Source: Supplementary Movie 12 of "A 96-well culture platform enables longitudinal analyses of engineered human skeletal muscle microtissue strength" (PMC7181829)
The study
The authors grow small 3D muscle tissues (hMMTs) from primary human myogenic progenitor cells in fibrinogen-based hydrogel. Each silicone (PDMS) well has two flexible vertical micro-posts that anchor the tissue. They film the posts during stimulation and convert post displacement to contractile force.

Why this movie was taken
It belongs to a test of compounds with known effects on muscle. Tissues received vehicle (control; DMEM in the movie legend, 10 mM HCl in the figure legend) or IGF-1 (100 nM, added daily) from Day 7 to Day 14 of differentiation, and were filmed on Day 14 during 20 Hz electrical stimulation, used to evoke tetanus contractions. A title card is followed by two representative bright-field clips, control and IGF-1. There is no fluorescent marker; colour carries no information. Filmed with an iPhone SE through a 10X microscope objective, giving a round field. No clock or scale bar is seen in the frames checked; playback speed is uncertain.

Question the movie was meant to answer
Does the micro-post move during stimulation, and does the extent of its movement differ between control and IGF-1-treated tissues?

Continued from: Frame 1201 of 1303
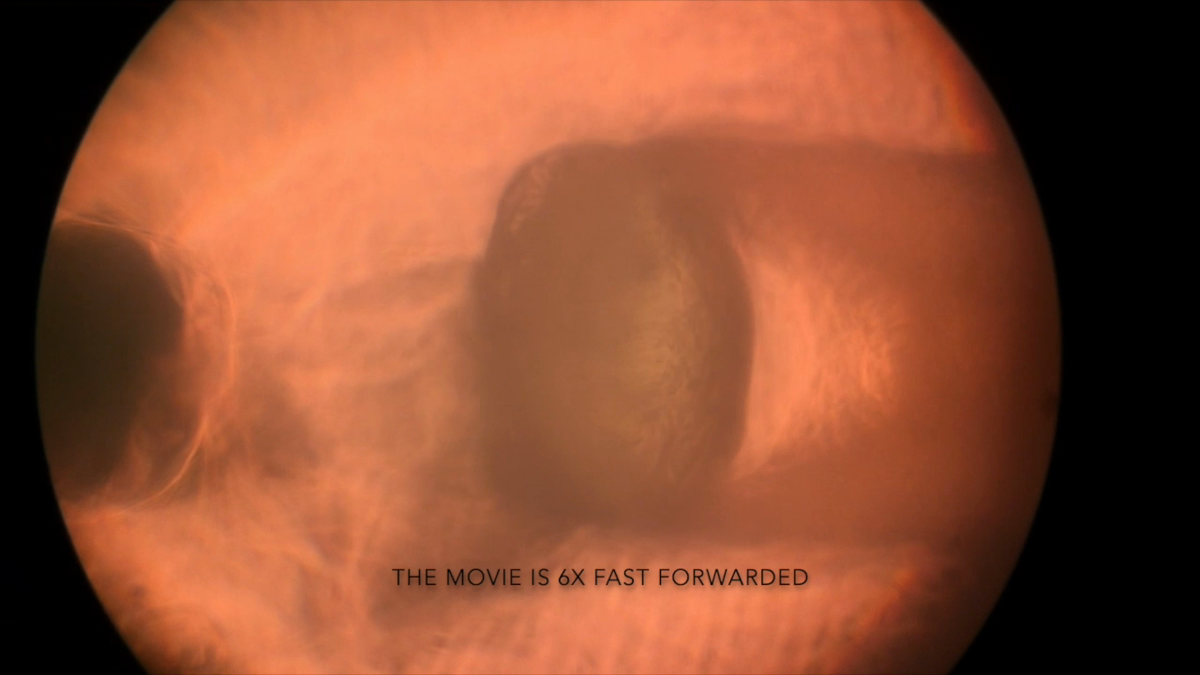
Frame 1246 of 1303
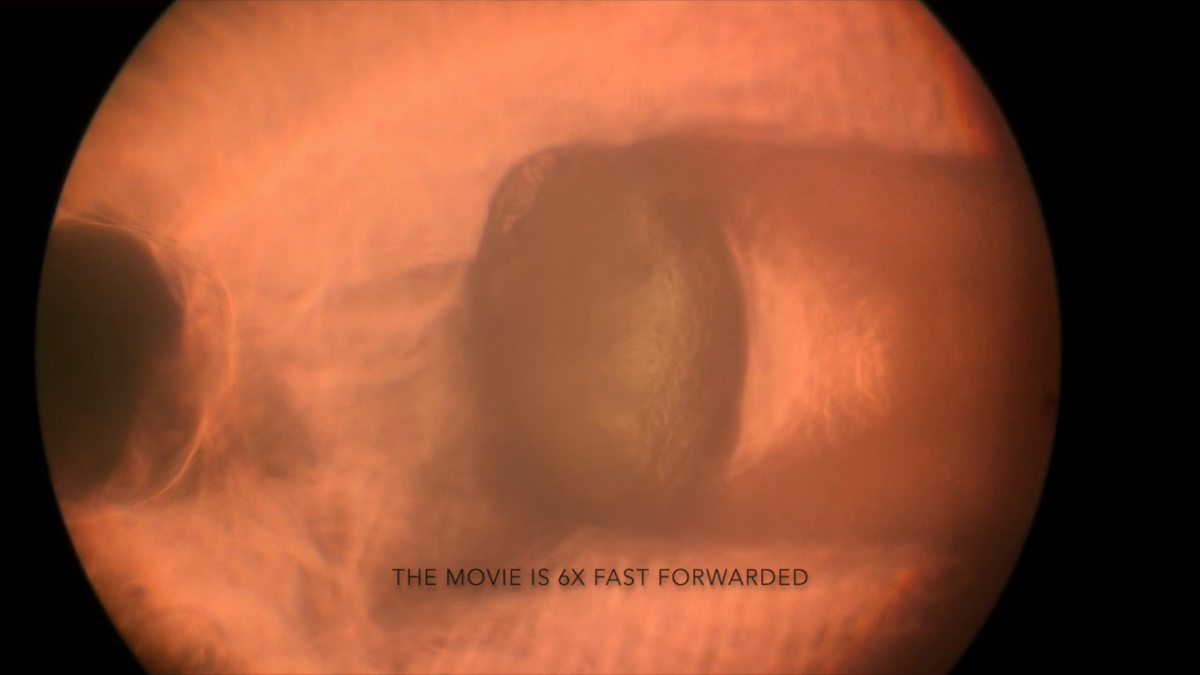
The IGF-1-treated myotubes finish relaxing from their fourth contraction, give two small, brief tugs on the post, and are just starting a fifth pull. The post's leading edge recoils by roughly another twenty-fifth of its width, mostly at once. During the slow tail it then reverses twice, leaning back toward the opposite anchor by only about a two-hundredth of its width each time before letting go. The whole post shares the movement while the dark structure behind stays put.

These tugs are about 3% of an evoked pull. They are probably spontaneous contractions of some of the myotubes, since tissues in this study's other movies also contract on their own and show small movements between trains; stray pulses could do the same. Such activity would mean that some myotubes release calcium without a train.

The edge finally moves by about a fortieth of the post's width and the face blurs, which is probably the first rise of a fifth evoked tension. Large pulls begin at roughly even intervals, which fits myotubes following external trains. Whether peak force is maintained cannot be judged yet.

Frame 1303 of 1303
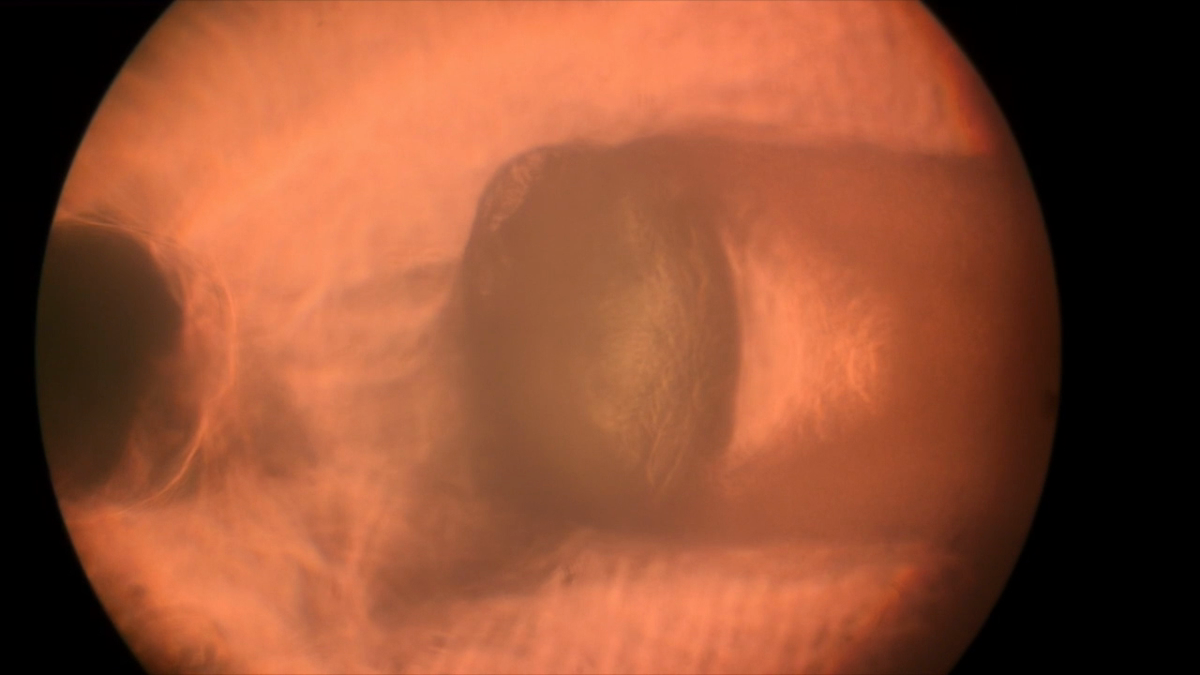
The IGF-1-treated myotubes complete a fifth contraction and relax again, so the small shift seen earlier was the start of a pull. Most of the tension develops at once, followed by a creep until release. The leading edge moves about a sixth of the post's width and the outer shoulder about a quarter. The post then recoils and creeps back as its ridged face sharpens, stopping about a fiftieth of its width inward of its first resting place. This is the weakest of five pulls, about two-thirds of the first, yet relaxation is not slower. Fatigue of excitation or calcium release fits, with no obvious contracture.

Both posts move, and both tissues weaken across five trains, the control to about 60%. At every pull the treated muscle moves its post further: about 3.5-fold at the leading edge and just over fivefold at the outer end. Reported IGF-1 gains in engineered muscle are smaller, from about 28% in primary human tissue to 93% in mouse (PMC9126583). Growth of contractile protein is a plausible contributor, but anchorage height, calcium release or ordinary variation between tissues probably adds to a difference this large.

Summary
Each tissue contains human myotubes anchored in gel between flexible posts. During stimulation, membrane depolarisation should release stored calcium, crossbridges shorten the myotubes, and the tissue bends its post; calcium reuptake and crossbridge detachment then let the elastic post re-stretch the tissue. The movie shows only the post and anchoring tissue. Calcium, sarcomeres and pulses are not visible.

There is no clock, so times are frame numbers; both clips are labelled 6× speed. The control tissue rests until about 403, then pulls five times, peaking near 433, 502, 577, 646 and 724. The pulls shrink steadily, from about a sixteenth to a twenty-eighth of the post's width. The IGF-1 tissue rests at 880–934, then also pulls five times, peaking near 961, 1036, 1114, 1192 and 1270. Its leading edge moves about a quarter of the post's width at first and about a sixth at the end. Each pull rises quickly, creeps upward until release and relaxes in a fast phase with a slow tail. Two tiny extra tugs occur between the fourth and fifth treated pulls, near 1219 and 1228.

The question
Yes, the post moves in both tissues, and it moves further in the IGF-1-treated one at every pull: about 3.5-fold at the post's leading edge and just over fivefold at its outer end, the side the authors' tracker follows in Supplementary Movie 4. The ratio depends on the landmark because the treated post tilts out of focus.

The movie answers clearly for this pair, but only partly for IGF-1 in general: it has one tissue per condition, no stimulus marker, and no check of post stiffness or tissue height. Controls in two companion movies (11 and 13) move about 1.7 and 0.8 times as far as this one at their first pull, so control tissues vary about twofold. The treated tissue exceeds all three, but reported IGF-1 gains in engineered muscle are smaller, from about 28% in primary human tissue to 93% in mouse (PMC9126583).

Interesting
1. Both tissues weaken from train to train: the fifth pull is about 60% of the first in the control and 65% in the treated tissue, while relaxation does not slow. Companion controls lose about a tenth to a quarter. I am confident of the decline, unsure of its cause; falling calcium release, failing excitation or a drifting stimulus could each explain it. Calcium imaging during the trains, with the stimulus current recorded and rest periods varied, would separate these.

2. The treated post tugs twice, very slightly, near 1219 and 1228, at about 3% of an evoked pull, while the background stays still. I am confident of the movement, and moderately sure it is spontaneous contraction of some myotubes. Calcium imaging with the stimulator off would test this.

3. The gap inside the treated tissue's loop travels with the post and lengthens slightly, so the loop may act like a tendon while myotubes further along shorten. I am moderately sure. Strain mapping of the whole tissue with embedded beads, followed by sarcomere staining, would test it. The treated post also ends about a fiftieth of its width inward of frame 880, which could be gel creep, residual tension or slow recoil.

